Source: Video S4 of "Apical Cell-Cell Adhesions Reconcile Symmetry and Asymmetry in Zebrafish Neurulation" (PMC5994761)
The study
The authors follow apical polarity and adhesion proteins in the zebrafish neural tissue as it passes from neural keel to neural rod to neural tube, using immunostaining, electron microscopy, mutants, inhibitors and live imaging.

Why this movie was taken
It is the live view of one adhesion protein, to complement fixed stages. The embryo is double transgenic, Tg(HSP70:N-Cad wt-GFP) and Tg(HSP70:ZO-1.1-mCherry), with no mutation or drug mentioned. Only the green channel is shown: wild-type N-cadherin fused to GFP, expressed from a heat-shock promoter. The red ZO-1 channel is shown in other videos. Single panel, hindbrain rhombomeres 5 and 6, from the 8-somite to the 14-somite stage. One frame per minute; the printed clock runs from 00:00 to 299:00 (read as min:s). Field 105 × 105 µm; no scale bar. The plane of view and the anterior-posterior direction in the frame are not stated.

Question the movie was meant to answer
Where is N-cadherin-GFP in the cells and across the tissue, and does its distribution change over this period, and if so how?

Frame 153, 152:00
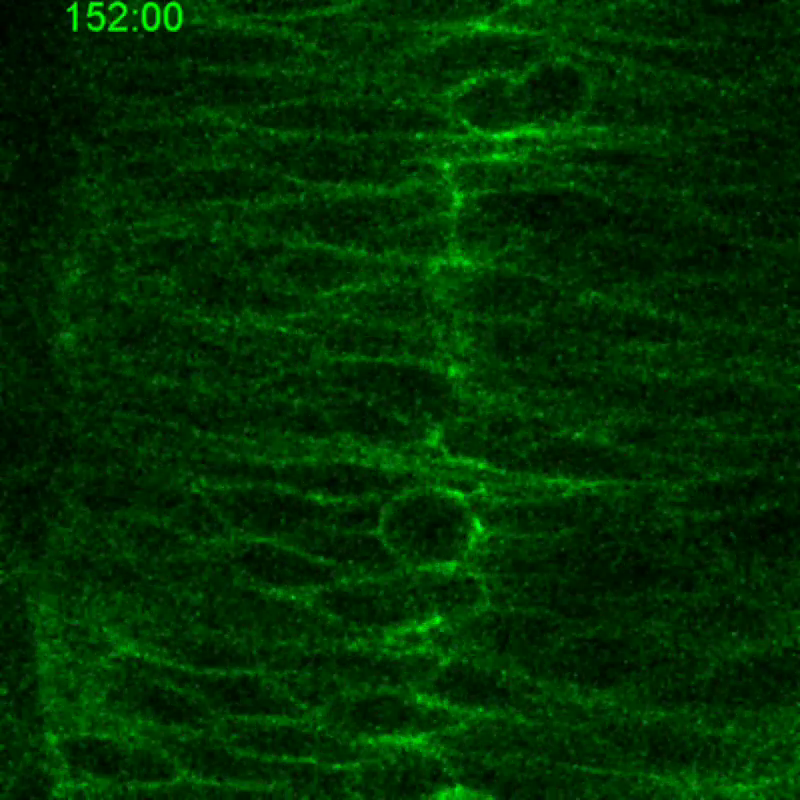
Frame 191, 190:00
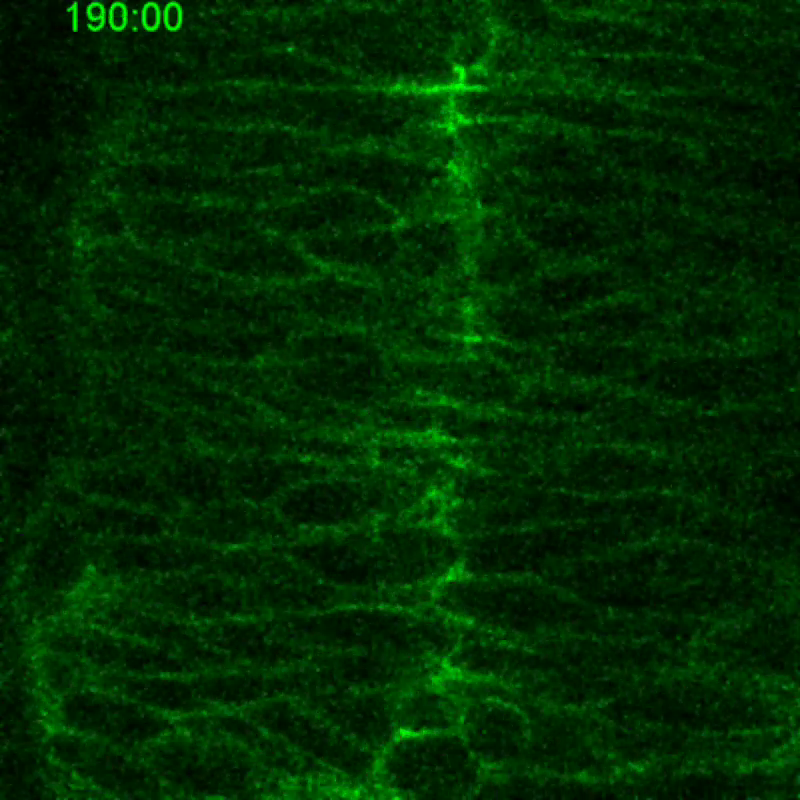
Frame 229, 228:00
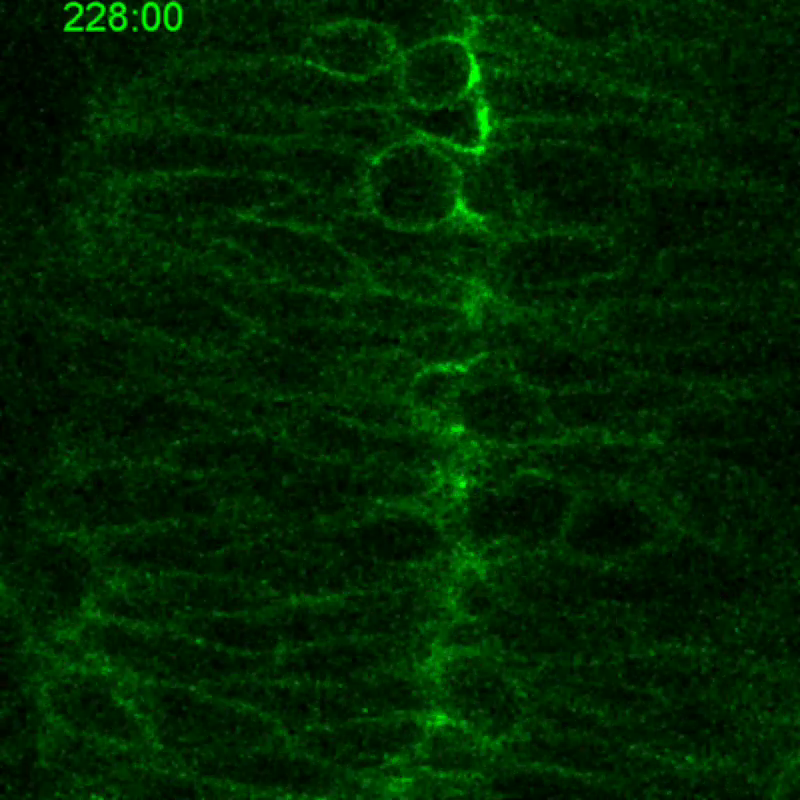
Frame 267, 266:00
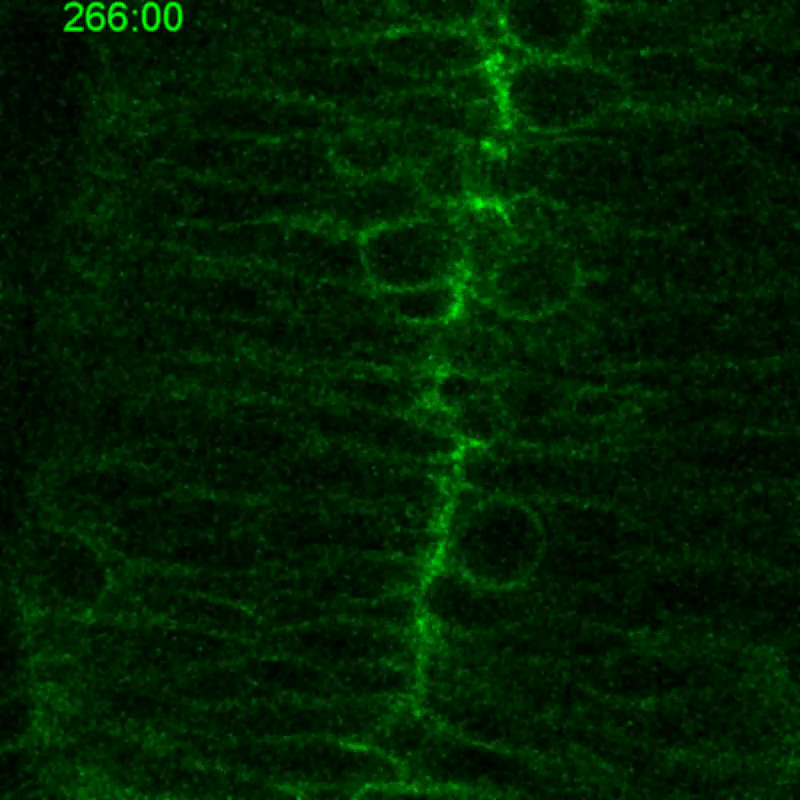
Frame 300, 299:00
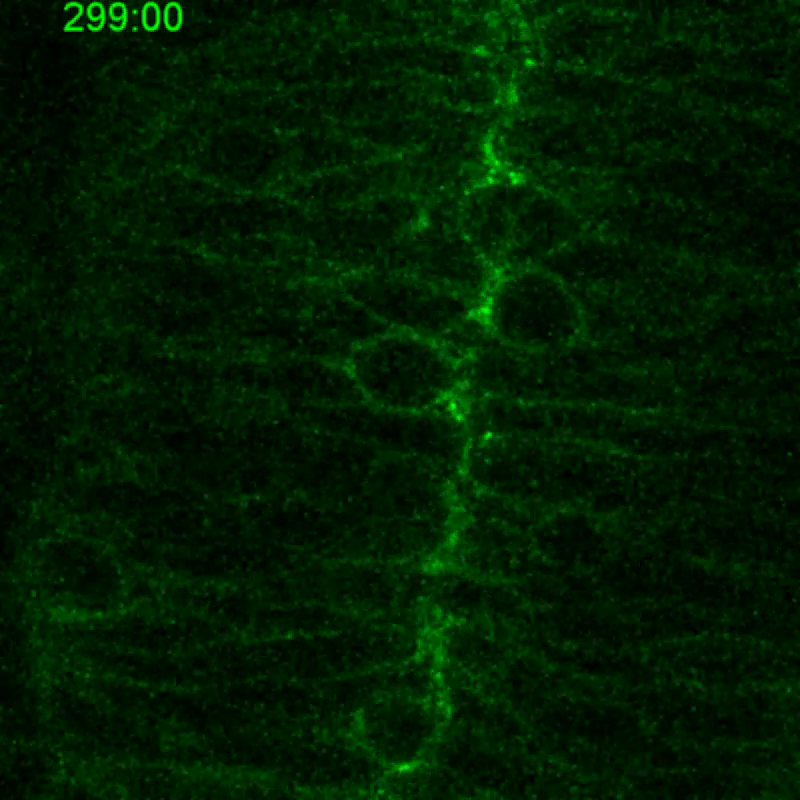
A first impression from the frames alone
The long-lived round cell may be the outer daughter of a one-sided division that returns to the apical interface. Seen in frames: an oval, probably mitotic, cell lies against the midline at 222:00. At 230:00 two rounded profiles lie side by side in almost the same place, one nearer the midline and one about 20 µm out. By 239:00 both are closer to the midline, and the outer one settles against it by about 253:00 and stays round to at least 287:00. Earlier notes treated this cell as an unexplained prolonged rounding. Inference: the pair may be sisters from the 222:00 cell, with the outer sister lacking a grip at first and then moving back to re-attach. That would link unequal inheritance of the midline contact to a later recovery step. The division is not visible in the sampled frames, and the outer profile seems to enlarge, which could be growth, depth change or a different cell.

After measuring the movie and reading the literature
Supposed sister is a neighbour arriving to divide
The round cell that settles against the midline of the fish hindbrain is most likely not a detached daughter coming back: in the one case available, frame-by-frame tracking shows a separate cell already moving in behind a rounded one before any division, rounding up to a full-sized cell, and probably dividing itself about an hour later.

The limits come first: this is one cell pair in one embryo and one optical plane, without a chromatin label, so lineage cannot be proved. The pixels still speak clearly enough against the proposed story.

The first reader suggested that a round cell resting on the N-cadherin seam is the outer sister of a one-sided division that lost its grip and returned. The still frames are described fairly: an oval cell at 222:00, a pair at 230:00, an outer profile that moves in and settles. The lineage fails.

A dividing cell stretches, gains a wall inside its outline and leaves smaller daughters. In 4 of 4 reference divisions in this movie the outer border moves outward (weakly in one) and a wall appears inside the mother's footprint; seven measured daughters are 0.5-0.66 of their mothers. When the outer profile appears, the oval cell does none of this. It stays at 118 µm² while the other is already 71 µm², and its outer border moves inward from 163 to 126 px over f222-228. The outer body is also too early: it is visible as a dark territory at f224-226, and its basal border is travelling inward from f223. It later reaches about 0.9 of the oval cell's size.

The simplest account is that a neighbour moves toward the seam behind an already rounded cell. A wall that appears inside the oval cell at f229-230 suggests that this cell then divides, but the wall is faint and the stretch small, so I hold that at about 65%. The neighbour probably divides too: at f293-297 its outer edge moves outward from 114 to 171 px, a wall forms, and two profiles of 52 and 64 µm² replace one of 101. This rests on few frames near the end of the file, with a shift of depth.

Apical movement before mitosis is established in zebrafish neuroepithelium (PMC2791877), and midline divisions in the neural keel and rod are well described (PMC2791883, PMC7774892). The source paper tracks no cells in this video; Figures 1, 4, S1 and S4 show fixed stages and diagrams. Movies S5 and S6 match this recording and are not repeats.

One loose end is the long rounding, about 55 min against roughly 9-13 min in the 4 reference cells. It is a single, unlabelled cell and supports no claim. The return of a detached daughter is not supported, and the finding should be scored low.

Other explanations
1. Returning outer daughter of a one-sided division (first reader): about 5%. For: clear outline appears abruptly at f227 with a straight shared border at f229-233. Against: no loss of area or stretch of the oval cell (0 of 1, against 4 of 4 references that stretch), body present at f224-226, growth to 0.9 of mother size.
2. Unrelated cell drifting through the plane, no cell-cycle meaning: about 6%. For: interior brightness rises from about 0.6 to 1.0 of background at f260-280, a likely depth change. Against: steady inward path, round outline, paired profiles at f293-297.
3. Daughter delayed and re-entering mitosis: about 1%; requires daughterhood and rapid growth in section.
Sub-question, the wall at f229-230: a neighbour's membrane or fold entering the plane, about 35%; this would not restore the sister reading.
Sub-question, end of cell 2: another neighbour at f294 instead of division, about 25%.

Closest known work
Nearest: PMC2791877 (opened): zebrafish retina, persistent apical nuclear movement beginning about 30 min before metaphase, then apical mitosis. Same behaviour class as cell 2; differs in tissue and uses nuclear labels. Left as new: nothing but one unusually long rounding, unproven.
PMC2791883 (opened): C-division review; mediolateral midline divisions, the daughter staying on its side may keep a thin basal process. No return event in the passages read.
PMC7774892 (opened): hindbrain C-divisions with a Cdh2 reporter; neighbours ingress into the furrow in 21 of 21 divisions, so neighbours pressed against dividing cells are expected.
PMC5356445 (opened): non-apical progenitors at 24 hpf and later, keeping or losing apical contact; differs because cell 2 reaches the seam.
PMC5994761 (source, opened). Daughter reinsertion papers appeared in a check (titles and openings only, not opened).

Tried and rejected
Sister-pair reading: tested with outline areas, long-axis border positions, grey-level onset and kymographs, against four divisions in the same movie; rejected. First kymographs left the stretch in references B, C and D unclear, so it was re-measured along each division axis. ZO-1 channel as lineage mark: too bright and diffuse; the merge shows only a weak spot near the shared border. Outlines that jumped to a neighbour's border (B inner daughter, A mother at f204, seam-side case profile) are not used as firm numbers. Interior brightness as mitotic clock: confounded by depth. A further set of cells at f258-282 was viewed but overlapped too much to add reference divisions.

